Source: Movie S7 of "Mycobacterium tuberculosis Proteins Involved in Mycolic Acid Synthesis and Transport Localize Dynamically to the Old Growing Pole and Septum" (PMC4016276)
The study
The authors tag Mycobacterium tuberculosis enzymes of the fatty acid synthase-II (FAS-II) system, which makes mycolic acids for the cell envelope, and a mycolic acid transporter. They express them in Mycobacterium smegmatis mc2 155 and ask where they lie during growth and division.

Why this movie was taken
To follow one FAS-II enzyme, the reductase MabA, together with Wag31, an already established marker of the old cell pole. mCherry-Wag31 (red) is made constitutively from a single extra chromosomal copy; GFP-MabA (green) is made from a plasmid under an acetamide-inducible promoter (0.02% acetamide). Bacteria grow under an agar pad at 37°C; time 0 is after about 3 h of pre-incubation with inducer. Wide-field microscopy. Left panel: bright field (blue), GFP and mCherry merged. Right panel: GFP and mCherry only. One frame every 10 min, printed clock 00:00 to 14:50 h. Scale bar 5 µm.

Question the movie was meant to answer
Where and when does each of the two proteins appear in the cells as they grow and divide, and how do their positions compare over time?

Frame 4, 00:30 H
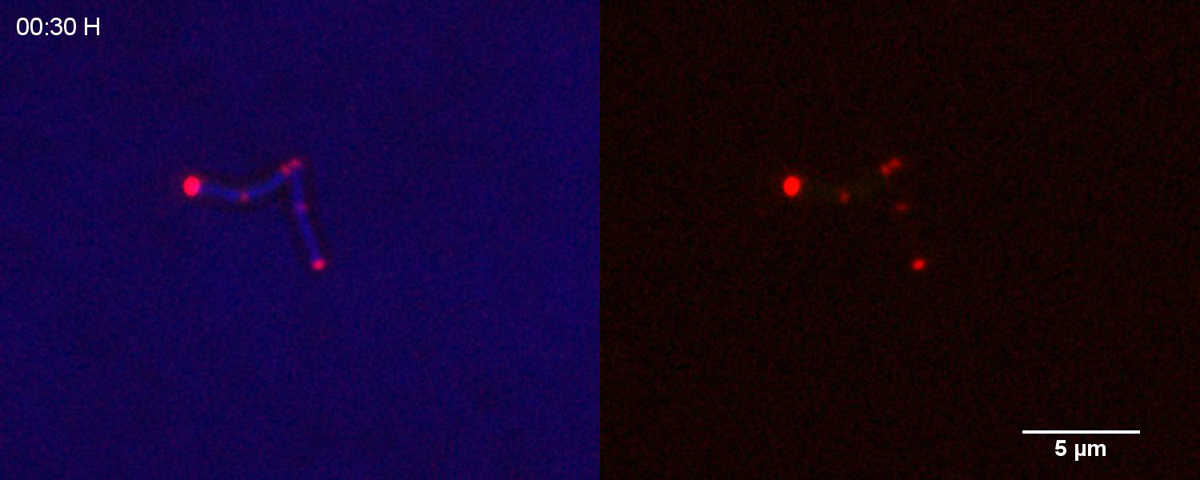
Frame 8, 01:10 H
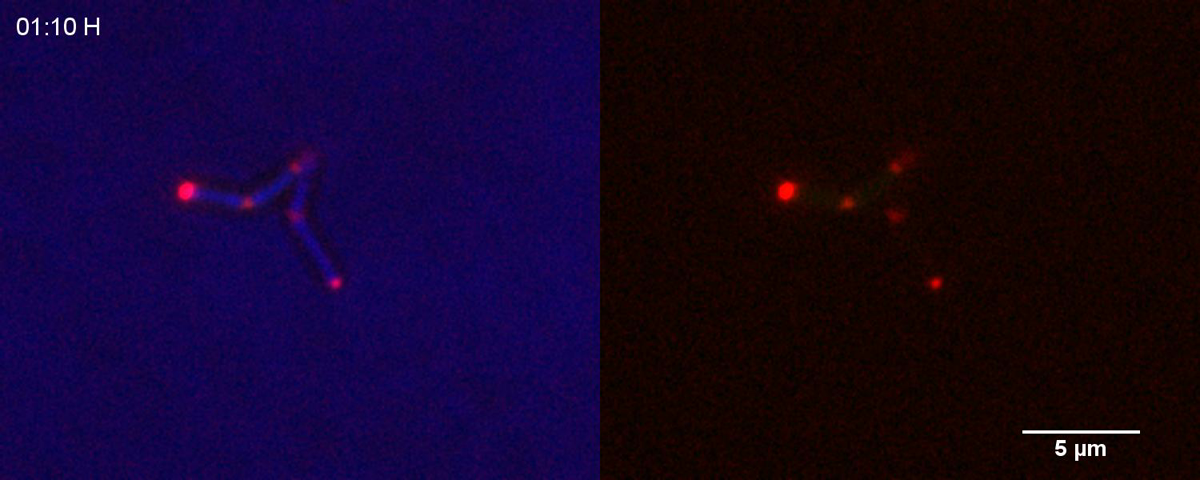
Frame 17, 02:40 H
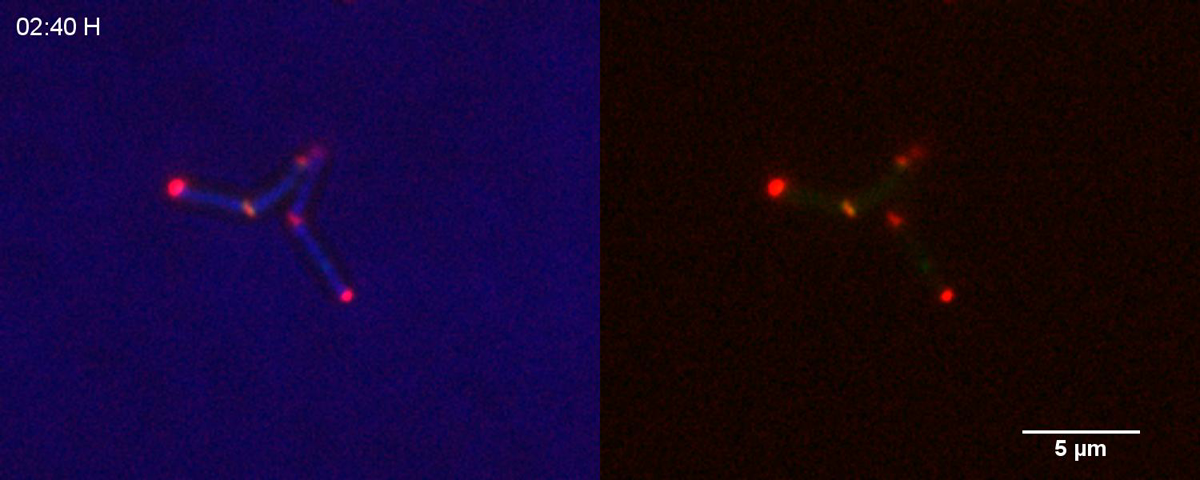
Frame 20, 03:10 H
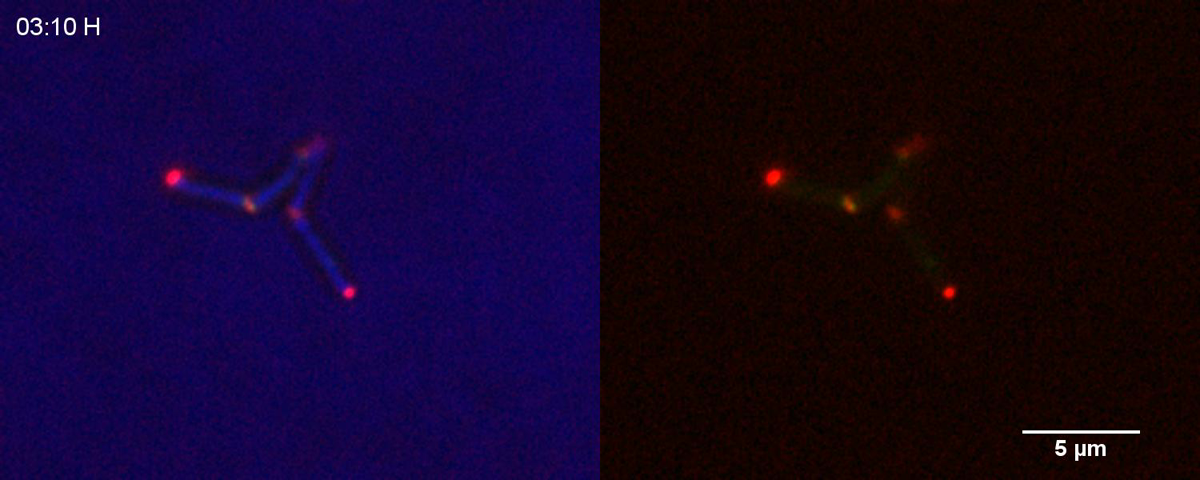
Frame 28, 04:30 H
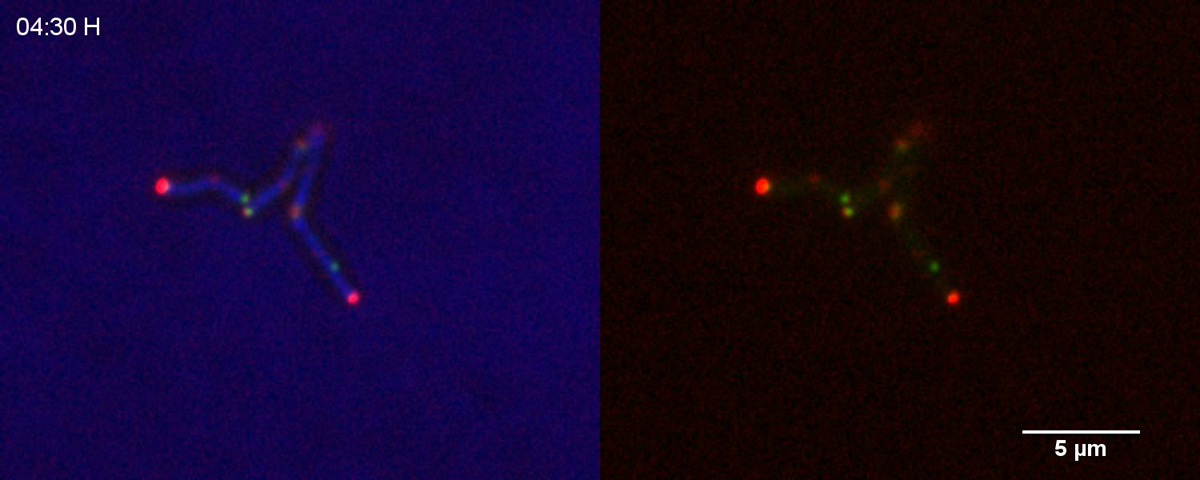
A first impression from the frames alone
MabA loads within one cell in the order septum, new pole, old pole, against the ranking of Wag31 amount. In frames: MabA is detectable at the septum from about 00:50, at the new pole by about 01:50, and only weakly beside the old pole by 02:40, becoming clear by 04:30. The old pole holds by far the most Wag31. Inference: while these sites share one cytoplasm they see similar MabA levels, so rising induction alone does not explain the order. Wag31 abundance does not set recruitment; active septal synthesis or a site-specific partner may. Caveats: saturated Wag31 can mask weak MabA in the merge, the new pole is out of focus early, and the time when the septum closes is unknown.

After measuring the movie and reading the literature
Tagged MabA reaches septum before poles
In two of four bacteria examined, newly induced enzyme MabA gathered at the division site before the old end, a sequence the authors already describe; the claimed three-step order could not be confirmed in the movie's first cell because its two ends lit up at about the same time.

The first reader saw MabA arrive at the septum, then the new pole, then the old pole of one cell, although the old pole holds most Wag31. The test that would settle this, raw GFP in many cells with a septum dye, cannot be run on this merged and compressed video. 

The first step is real in this cell. GFP at the septum is about twice the cell body by frames 7-9 while both poles are near body level. The second step is not confirmed. Both poles become distinct at frames 9-10 and have similar ratios at frame 18. The new pole leads at frames 11-12 and slightly at 22 and 24, so a small lead is not excluded; the old pole leads at others. The old pole looked late partly because clipped red hides green beneath it. The authors' separate GFP image at 2 h shows foci at both ends. The clear late event is a strong rise at the old pole from frame 27.

Septum before old or outer pole holds in 2 of 4 cells. The second case is a cell in Movie S2, where no Wag31 label can mask anything; there a junction also lights before the outer pole, which would favour the reader's order if that junction is the cell's new pole. Its neighbour lights at an end first, polarity unmarked. In cell 2 of the main movie the first focus lies away from the Wag31-marked septum. Free GFP makes no such foci.

So Wag31 amount did not predict early MabA amount in cell 1: this is seen. That septal synthesis or a partner recruits MabA is untested. One counterexample was measured: the next septum of daughter 1.1 carried Wag31 from frame 25, while MabA stayed at about body level through frame 47 and the old pole grew about fivefold. Other later septa were only judged by eye and vary. Cell-cycle timing, growth of existing foci, aggregation of an induced fusion, and the doubled septal faces all remain possible, though the authors argue against aggregation.

The paper already reports the order, in text and in Figure 5, which shows this very cell. Later work on PgfA and MmpL3 also separates protein placement from Wag31 alone. What is left is modest: finer timing, near-simultaneous poles in one cell, a second cell that does not match the stated 'exactly the same dynamics', and one empty later septum. With four cells and conflicting cases, I score the finding low.

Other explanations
1. Merge masking makes the old pole look late relative to the new pole in S7 cell 1: about 75%. For: clipped red, green hole, Fig 5 foci at both poles at 2 h. Against: S2 has no red label and still shows junction before outer pole; the hole may be partly a true offset. Cannot explain septum-first (under 10%), as the unclipped new pole also lags.
2. Geometry and focus: two abutting septal faces blur into one spot and later split; the new pole is slightly out of focus. About 30% as a substantial contributor. Against: septum ratio 4.8 v about 2 at frame 17, more than twofold.
3. Self-assembly of an overexpressed fusion with growth at existing foci: 25-30%. For: cell 2's Wag31-free focus; later septum of 1.1 empty while old foci grow. Against: authors' arguments (foci split, KasB and InhA fusions active, no link to expression level). Not separable here.
4. Chance timing of cell cycle relative to induction: about 50% as a contributor, since order is not uniform over the 4 cells.

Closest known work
PMC4016276 (source, opened) is the nearest: same cell, same septal-pole then old-pole order. Left as new: 10-min timing, near-simultaneous poles in one cell, disagreement in cell 2, one later septum without MabA.
PMC9678360 (passages opened): PgfA reaches the septum before Wag31 and LamA sets old-pole abundance of PgfA and MmpL3, so Wag31 amount alone does not dictate placement. Different: transport proteins at steady expression.
PMC10148836 (passages opened): MmpL3 with Wag31 at septum then poles, old-pole preference; no MabA.
PMC6787098 (passages opened): HspX sorts aggregates to the M. smegmatis pole; septum-targeted HspX relocates them.
PMC4123723 (passages opened): rate-dependent polar patterns of induced fusions in E. coli.
PMC6978421 (not opened, abstract only): lag before new pole growth.

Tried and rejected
A check seeds were misplaced by the sheet title bar; redone in a check. The body-signal fall at frames 27-28 in a check was sampling off the bent cell; a check shows none. Display scaling for the frame-27 jump: septum +20%, old pole +94%, so scaling alone does not explain it; focus or movement may. The septum-2 track in a check is unreliable after about frame 51 (values 44-66 at frames 69-73 may be another spot or a separated pole), so it cannot show that MabA never arrives. Other later septa were judged by eye only. Literature searches covered open titles and abstracts only.

